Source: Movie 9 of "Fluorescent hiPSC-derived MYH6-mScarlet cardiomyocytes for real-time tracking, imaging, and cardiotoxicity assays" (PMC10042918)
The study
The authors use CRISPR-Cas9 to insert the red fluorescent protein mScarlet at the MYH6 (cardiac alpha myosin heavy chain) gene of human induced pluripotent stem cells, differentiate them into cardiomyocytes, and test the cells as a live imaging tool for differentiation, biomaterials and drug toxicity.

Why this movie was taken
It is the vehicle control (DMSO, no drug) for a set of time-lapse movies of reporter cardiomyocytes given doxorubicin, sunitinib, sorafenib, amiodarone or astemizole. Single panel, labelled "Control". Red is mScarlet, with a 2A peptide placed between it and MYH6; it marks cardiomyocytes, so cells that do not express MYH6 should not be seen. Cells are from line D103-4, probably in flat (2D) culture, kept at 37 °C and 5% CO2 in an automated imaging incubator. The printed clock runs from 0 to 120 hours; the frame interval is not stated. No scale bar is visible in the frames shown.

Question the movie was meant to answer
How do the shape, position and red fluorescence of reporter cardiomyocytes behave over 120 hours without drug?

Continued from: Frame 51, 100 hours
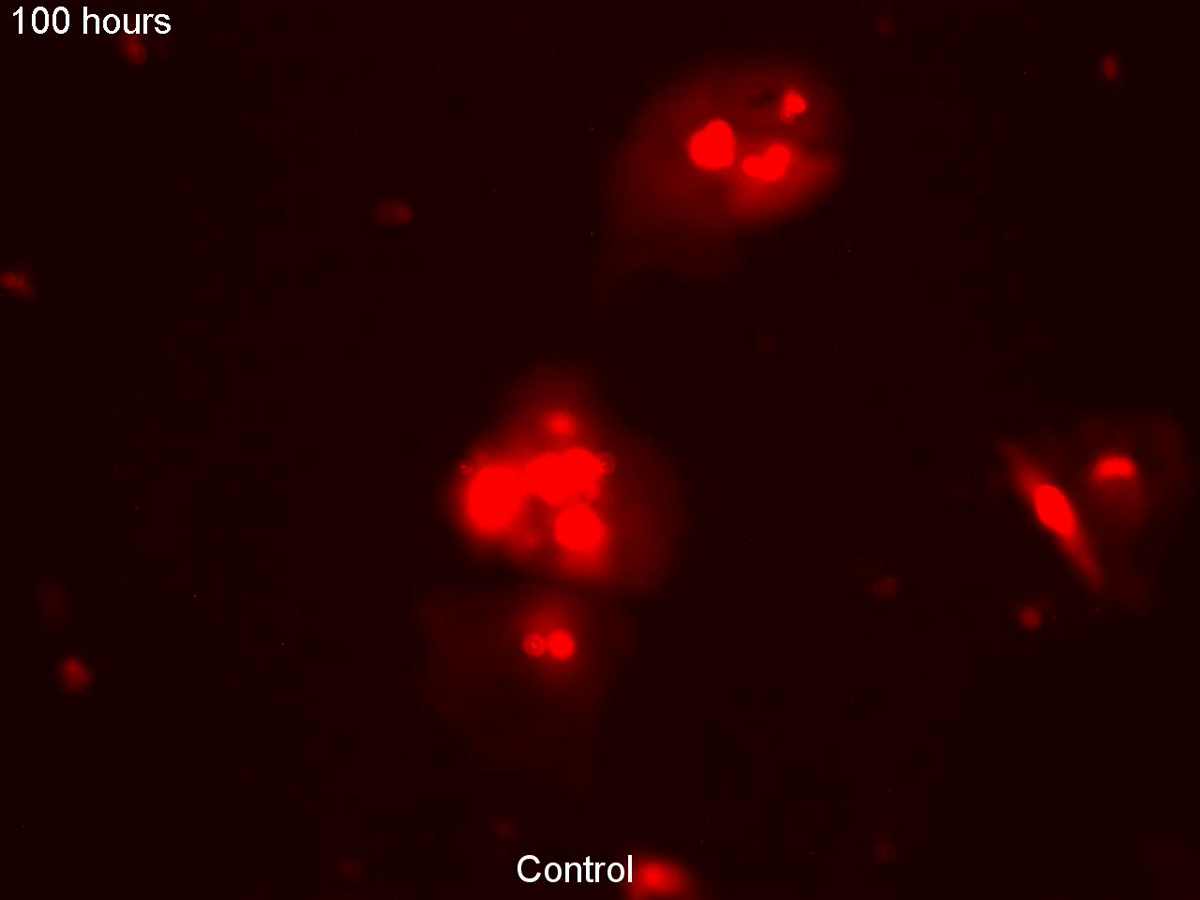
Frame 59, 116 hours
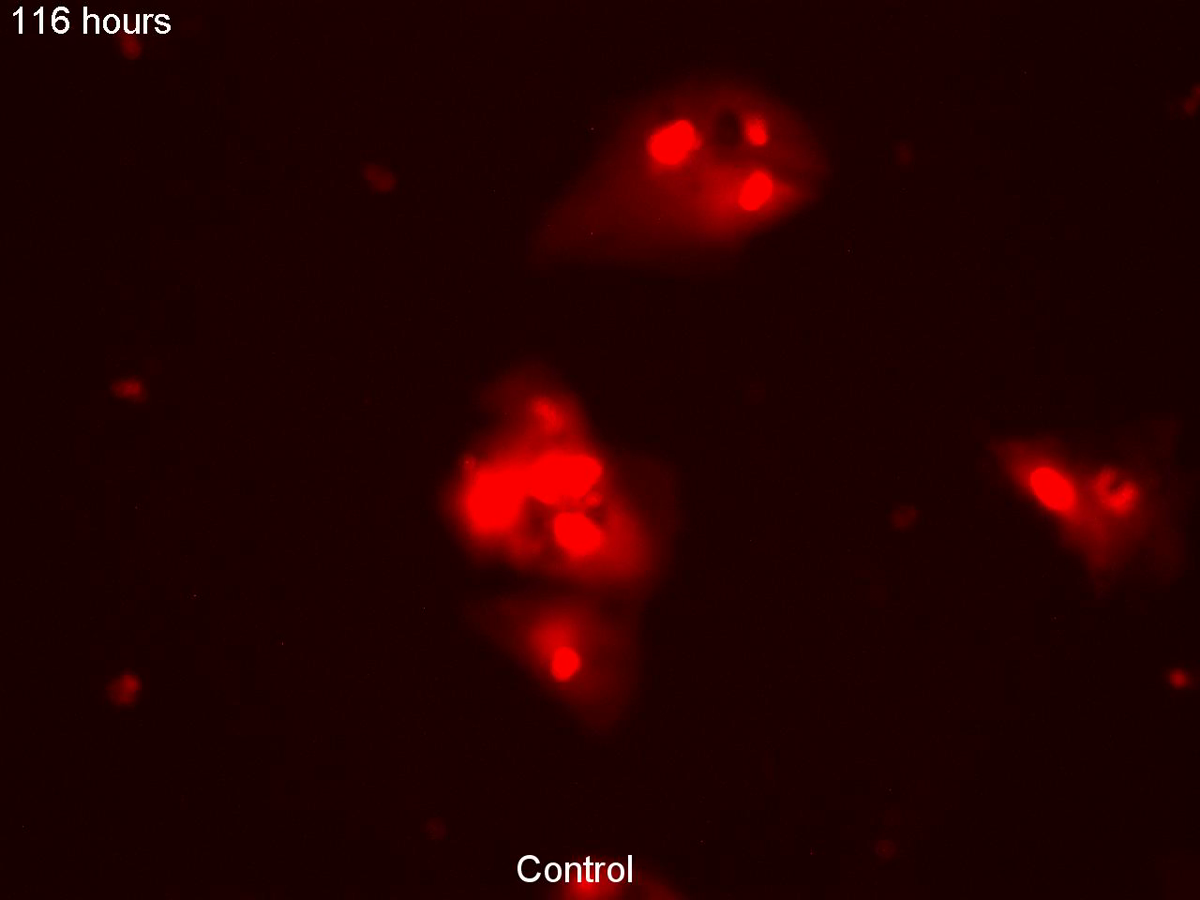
Without drug, the cardiomyocytes still swap spreading for contraction, each on its own schedule. The sheet-like cell narrows into a long strip by 104 to 108 hours, then quickly gives up its lower end, tapering by 112 and shortening into a triangle by 116. Its area falls by about two fifths from 108 to 116 hours while its total mScarlet signal stays level, so thickening cytoplasm explains its brighter look without renewed MYH6 expression. Its two inclusions overlap by 104 hours and form one notched body at 108; stacking explains this as well as endolysosome fusion, because both outlines are still visible at 104.

The right-hand cell shortens and broadens from its spindle, so that alignment was temporary. Its cytoplasm now overlaps its neighbour's in projection, while the neighbour's inclusion becomes horseshoe-shaped. The upper group meanwhile draws its skirt into a pointed margin, and a dark slit between its inclusions opens into a round hole, much as at 84 hours, probably a vacuole or an unlabelled cell. The lowest cell slips largely out of view again by 116. The central group largely keeps its footprint, so local remodelling continues without visible detachment.

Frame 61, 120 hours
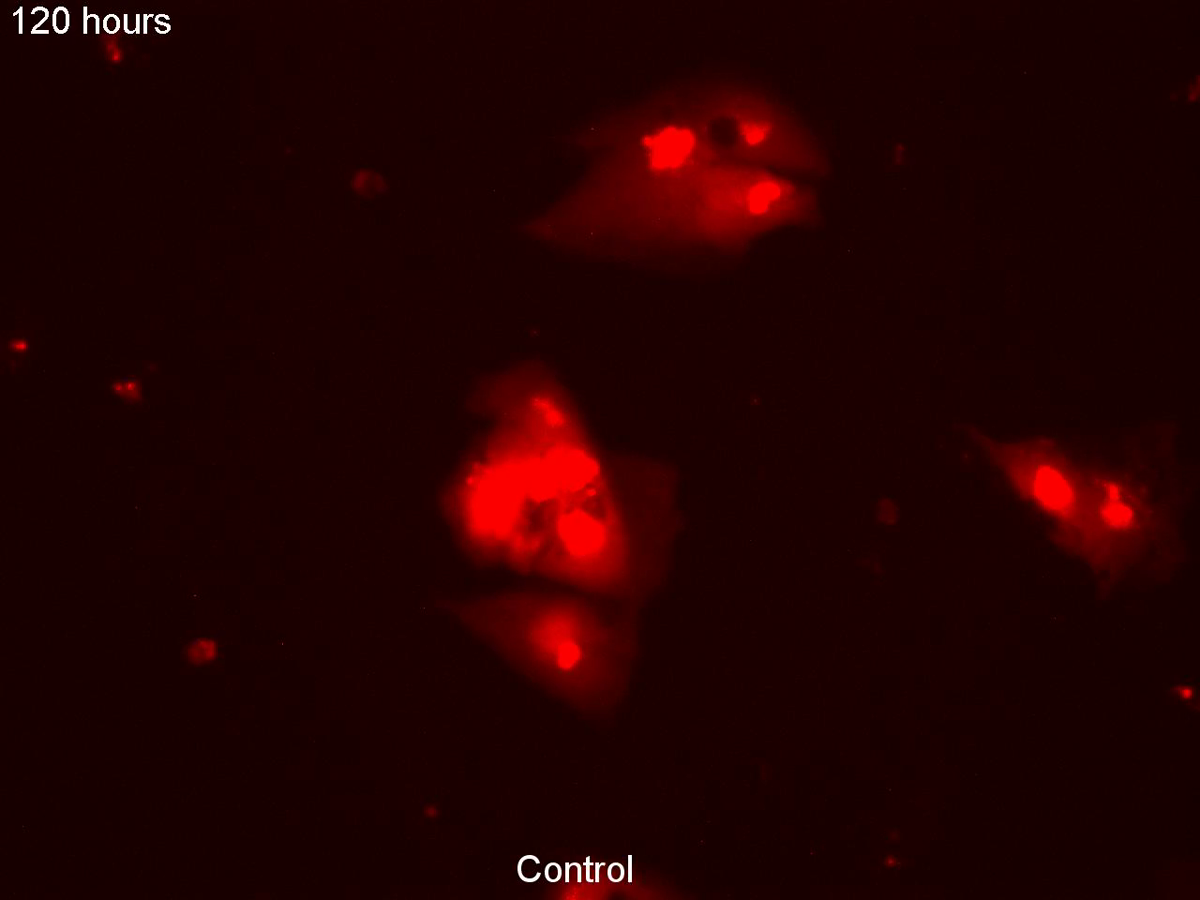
The main cardiomyocytes end 120 hours without drug still attached, spread and rich in mScarlet, and change little in the last 4 hours; the lowest cell is now mostly beyond the field. The image is sharper, so the longer points on the sheet-like cell, right-hand cell and upper group may be fine processes coming into focus rather than new growth. The sheet-like cell holds its triangular shape, so its rapid shortening has paused.

The upper group's largest inclusion now has a knobbly outline, as if several bodies are packed together. This favours endolysosome clustering over fusion there and suggests defocus exaggerated its earlier roundness. The right-hand neighbour's horseshoe becomes a compact body with a short tail. A sharp cleft in the upper group suggests two adjoining cells, and the dim, straight-edged sheet beside the central group could be a separate low-expressing cell rather than a lamella.

Isolated clusters still shift, one by more than a rounded-cell diameter in 4 hours, while the cardiomyocytes stay put. The inclusions of the right-hand pair and upper group lie within about one such diameter of where they began, so the baseline is continual reshaping with little net travel; beating and viability remain untested.

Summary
These human iPSC-derived cardiomyocytes make mScarlet with alpha myosin heavy chain from MYH6. The 2A peptide should release the reporter to fill the cell, so it reveals cell shape. Shape probably reflects actomyosin tension balanced against substrate adhesion, though neither was measured. The clock steps by 2 hours, but the image renews only every 4.

The central group drew in between 4 and 28 hours, rearranged within much the same footprint by 40, and showed a wider thin outer margin by 84, perhaps partly a separate dim cell. The cell below sent out and lost a thin tail, flattened into a four-cornered sheet by 48 to 52 hours, pulled a long point by 68, lost it by 84, re-extended by 100 and contracted into a triangle by 116. The right-hand cell lost its long process, became a spindle by 92 to 100 hours, then shortened. Each cell kept its own schedule. Bright inclusions moved and gathered, probably as endolysosomes. Isolated clusters kept travelling, some over two to three rounded-cell diameters within 12 hours, perhaps inside unlabelled cells.

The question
Without drug, the main cardiomyocytes reshape continually and reversibly and retain mScarlet for 120 hours. Inclusions tracked in the upper group and right-hand pair end within about one rounded-cell diameter of their starting points. Frames at 0, 28, 68, 100 and 120 hours show this best.

The movie answers partly. Shape and position are clear for these few cells. A bright sphere at the field corner slips out of view by 4 hours, and the lowest cell crosses the edge repeatedly and is mostly outside by 120, so their fates are unknown. Total displayed signal above background falls by about a tenth, and the upper group's by about a fifth, but inclusions saturate, focus varies and cells leave, so this is not a measure of reporter loss. Thickness also changes brightness: the sheet-like cell brightens between 108 and 116 hours as its area falls by two fifths, with its total signal level. MYH6 expression, viability and beating cannot be read from it.

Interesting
First, isolated mScarlet clusters travel in different directions, stopping and starting, and do so to the end: about 40% of their 4-hour steps exceed a third of a rounded-cell diameter at any stage. In the companion doxorubicin and astemizole movies, compact bodies are almost still over the last 40 hours. This fits carriage by live unlabelled cells that engulfed cardiomyocyte remains; in the heart, macrophages and myofibroblasts can both clear dying cells (PMC5671945). I am fairly confident of live carriage, less of the cell type. Phase contrast, a membrane dye and staining for fibroblast or macrophage markers would test this.

Second, granular inclusions at 0 hours become large, rounded masses by 68 to 100, then partly knobbly at 120. Endolysosomes may slowly accumulate mScarlet, which stays fluorescent in worm lysosomes (PMC10085801), and cluster. I am fairly sure they rearrange but unsure of their identity, because they look granular in sharp frames and rounded in blurred ones. LysoTracker or LAMP1 imaging in z-stacks, with lysosomal inhibition, would test it.

Third, the bright sphere beside the central group is separate at 0 hours, joins it in projection between 40 and 52 hours and stays joined to 120. The sheet-like cell touches the group in projection at about 28 to 44 hours, yet a dim seam separates them later. Neighbours may differ in forming junctions. Confidence is low; N-cadherin staining, dye transfer and calcium imaging would help.

